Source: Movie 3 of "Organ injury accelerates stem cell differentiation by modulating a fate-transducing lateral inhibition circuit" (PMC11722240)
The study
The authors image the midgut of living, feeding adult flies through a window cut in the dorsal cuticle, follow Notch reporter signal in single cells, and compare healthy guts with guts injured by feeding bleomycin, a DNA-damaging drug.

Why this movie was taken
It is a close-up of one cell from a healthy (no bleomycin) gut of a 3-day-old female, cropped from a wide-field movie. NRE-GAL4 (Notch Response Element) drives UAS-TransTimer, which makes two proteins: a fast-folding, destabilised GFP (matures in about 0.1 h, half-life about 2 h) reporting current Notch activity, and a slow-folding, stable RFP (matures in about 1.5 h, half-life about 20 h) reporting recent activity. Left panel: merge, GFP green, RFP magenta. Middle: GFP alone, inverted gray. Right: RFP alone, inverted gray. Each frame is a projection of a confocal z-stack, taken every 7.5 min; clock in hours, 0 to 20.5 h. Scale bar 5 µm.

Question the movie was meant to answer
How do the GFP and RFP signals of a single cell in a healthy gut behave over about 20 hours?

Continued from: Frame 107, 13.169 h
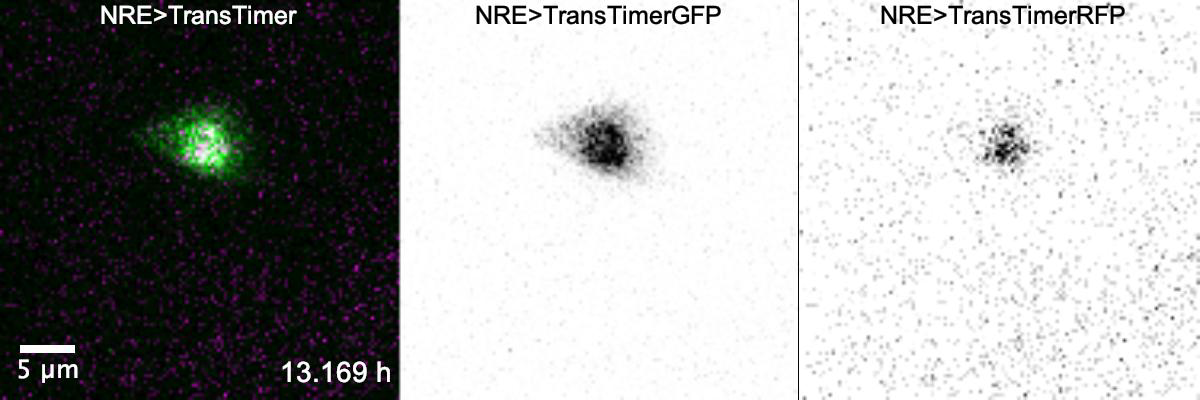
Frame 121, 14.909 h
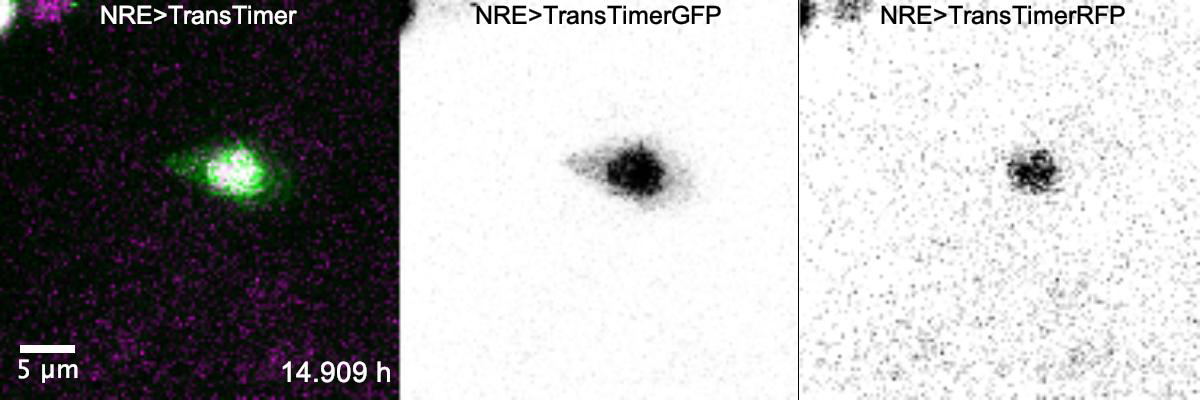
The cell is still making Notch reporter, and its GFP looks steadier than before. GFP in the core recovers by 13.4 h and stays dense to 14.9 h, whereas decay alone would have removed about 40%; the nearly saturated core could still hide a modest change. RFP climbs over the interval, with a dip near 13.9 h, and ends at its highest level so far. That is what a stable protein should do while synthesis continues at a steady rate, so sustained Notch signalling remains the simplest explanation, with persisting GAL4 a possible contributor.

The tapered tip persists, and faint GFP-filled cytoplasm is again clear on the opposite side by 14.7 h, making the cell about 12 µm long. Its earlier loss was therefore probably tilt or poor detection, or a reversible retraction.

At 14.9 h a neighbour strong in both reporters enters the field edge beside the RFP-rich, GFP-poor one. The paper's wider crop of this gut shows both as real, touching cells, so their different balances suggest different Notch histories within one healthy gut. Our cell shifts about 4 µm in the direction that brings them into view, favouring tissue movement. It has not divided, and its fate remains open.

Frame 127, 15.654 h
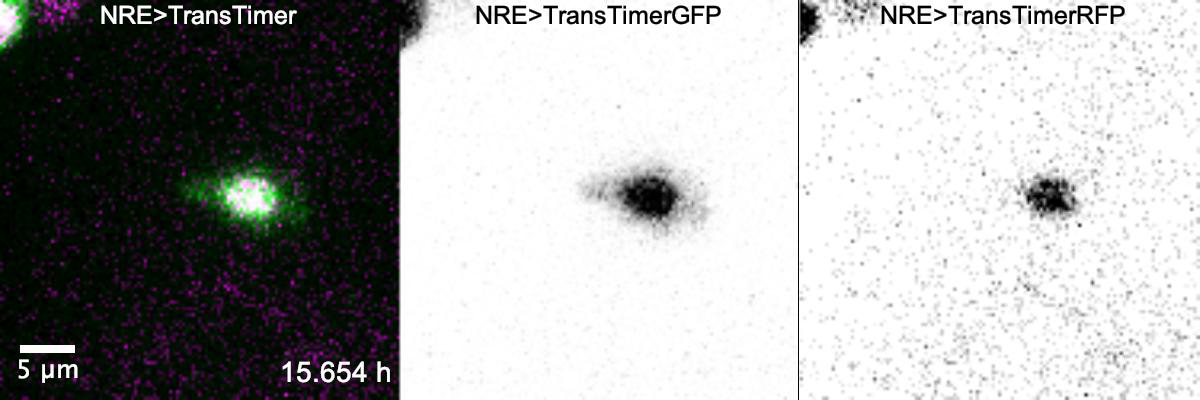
The cell is still making Notch reporter at a roughly steady level. Decay alone would remove about 23% of GFP in this interval and more than half since 13.4 h, yet the core stays dense, although its near-saturation could hide a modest decline. RFP keeps creeping upward: after a brief paling of both reporters at 15.0 h it reaches its highest level yet from 15.4 h, as a slowly lost protein would under continuing synthesis.

The tissue is also quieter: the cell stays within about 1 µm for most of the interval while its signal varies less, consistent with gut movement having contributed to earlier swings. A final shift of about 2 µm is only partly matched by the neighbours, which move about 0.6 µm the same way. Local stretching of the gut wall or tilt could account for the difference, and one frame is too little to show crawling. Both neighbouring cells persist with their different GFP-to-RFP balances.

The cell keeps its single core and tapered tip, while the opposite extension comes and goes, probably with tilt. It has not divided, and its fate remains open.

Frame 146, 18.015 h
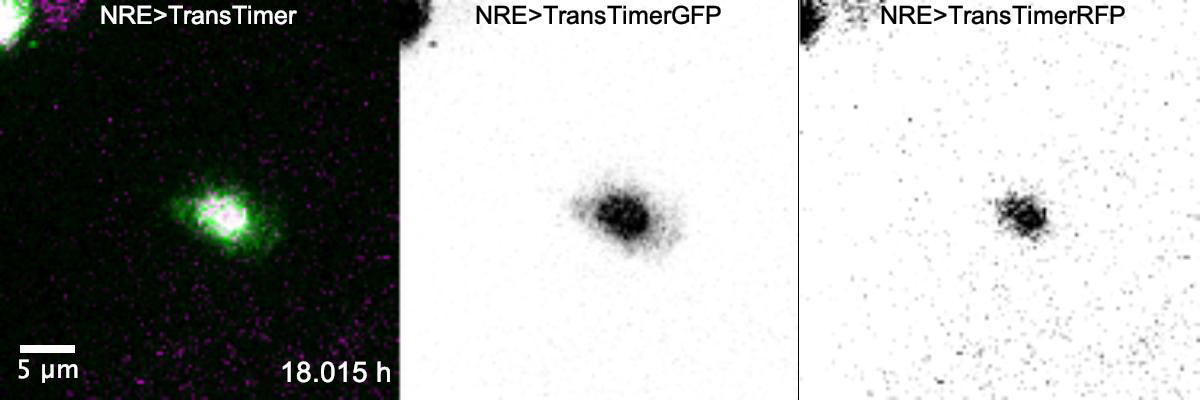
The cell is still making Notch reporter at a nearly steady level. Without synthesis, GFP would have lost about 55% in this interval and 80% since 13.4 h, yet the core remains dense. It looks slightly more mottled at 17.6 and 18.0 h, too little to separate from flicker. RFP edges up a further few percent to about its highest level near 17-18 h. Sustained Notch signalling still fits best, although persisting GAL4 and near-saturation could hide a modest decline.

The cell hardly moves through the epithelium. Its core ends about 3 µm from where it stood at 15.7 h, but some 2 µm of that is an immediate return from the brief shift just before. The remaining drift, mostly sideways after 17 h, amounts to little more than 1 µm relative to the neighbours. Tilting or local stretching explains this as readily as slow crawling. The tip shortens slightly, while cytoplasm on the opposite side looks broader. The cell has not divided, and its fate remains open.

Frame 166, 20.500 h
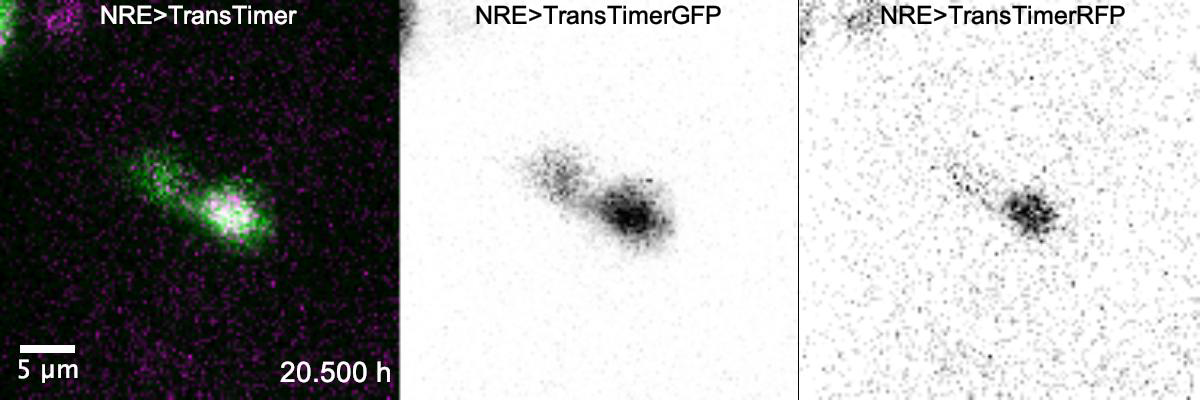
The cell ends the movie still making Notch reporter, with no sign of shutdown. Without synthesis, GFP would have lost nearly 60% since 18.0 h and over 90% since 13.4 h, yet the core remains dense. The core thins by only about 6% while GFP summed over the whole cell stays level, so spreading or tilt can explain it. RFP no longer rises, although a protein with a 20 h half-life should keep accumulating under constant synthesis. Notch output may therefore have eased a little, but display limits, bleaching or depth could also flatten the curve. Persisting GAL4 could smooth real fluctuations.

The cell stays within about 1 µm through 20.4 h, so nothing suggests migration. It shortens to about 11 µm as the cytoplasm opposite the tapered tip draws in or tilts from view.

At 20.5 h a paler, GFP-filled body with sparse RFP appears about 7 µm beyond the core on the tapered side, joined by a bridge. The neighbour at the field edge pales and smears in the same frame, so tissue movement during the z-stack probably recorded the cell twice, as at 11.9 h. Without a later frame, an extended protrusion, a hidden neighbour or a division cannot be excluded. Fate remains unresolved.

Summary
In the fly midgut, earlier work shows that Delta on one cell activates Notch in its neighbour, and strong activity commits that neighbour to become an enteroblast. This movie follows one small cell that raises its Notch reporter output over about half a day and then holds it to 20.5 h. At 0 h it has moderate GFP and at most a trace of RFP. RFP becomes steady from about 1.7 h and climbs in steps, clearly by 4.8 h and again after 8 h, until about 16-17 h. GFP reaches its plateau by 11-13 h. It then stays dense, although without synthesis over 90% would have decayed between 13.4 h and the end. Continuing Notch activity explains this best, with persisting GAL4 a possible contributor.

Brief swings, such as 3.6-3.9 or 10.4-10.8 h, change both reporters faster than stable RFP could be made or lost, so they reflect cell depth or detection. Gut movement carries the cell by up to 12 µm. Double images at 9.2, 9.8 and 11.9 h each resolve into one cell by the next frame, whereas mitosis here takes 30-60 min (PMC6277200); a similar one at 20.5 h has no later frame. No division is confirmed.

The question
The movie answers this for one cell: both signals rise, then hold. In display units core GFP grows about 2.5-fold. RFP goes from a trace to a strong signal, so the GFP-to-RFP ratio falls roughly tenfold and levels off near 16 h, as expected when a reporter switches on and stays on. The rise probably is not just better detection: surrounding noise is no heavier late in the movie than at 0 h, and a neighbour in the paper's wider crop of this gut shows no comparable rise, although depth could contribute. GFP never shows a lasting fall while RFP persists, the pattern expected after shutdown.

Near-saturated GFP, clipping of faint RFP, reporter delay and frame-to-frame flicker hide modest fluctuations, so these ratios are only approximate. RFP stops rising after about 17 h, and core GFP thins by about 6%; output may have eased slightly, or the display, bleaching or cell tilt may be responsible. One cell cannot show what is typical of healthy guts, and there is no bleomycin comparison here.

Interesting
1. The cell builds up Notch output over many hours rather than in one brief pulse. In earlier live imaging, midgut cells took 2.4-6.9 h to cross from stem-like to enteroblast levels of a Notch reporter (PMC6277200). This cell may be making such a transition; its change from oval to angular with a tapered tip resembles activated enteroblasts (PMC6936859). Confidence is moderate for the rise, low for fate. Test: measure depth-corrected, unsaturated GFP-to-RFP ratios, then stain the same cell for Delta and enteroblast markers.

2. Two touching neighbours at the field edge differ: one is RFP-rich and GFP-poor (first seen at 9.4 h), the other strong in both (from 14.9 h). The wider crop shows both as real cells, so one healthy gut probably holds cells whose Notch signalling is rising, sustained and past. Confidence is moderate that their histories differ, low on why. Test: trace sibling relationships with lineage labels and stain the RFP-rich cell for enteroendocrine and enterocyte markers.

3. In the wider crop, the distance between this cell and the touching pair grows from about 22 to 36 µm between 1.5 and 7 h, then shrinks to about 27 µm by 8.7 h. The gut wall may be stretching and relaxing, or the cells may crawl; later, with the tissue quiet, the cell drifts only about 1 µm relative to its neighbours, which favours stretching. Confidence is low. Test: image faster with a membrane marker and muscle landmarks, then block Rac or actin assembly in progenitors.

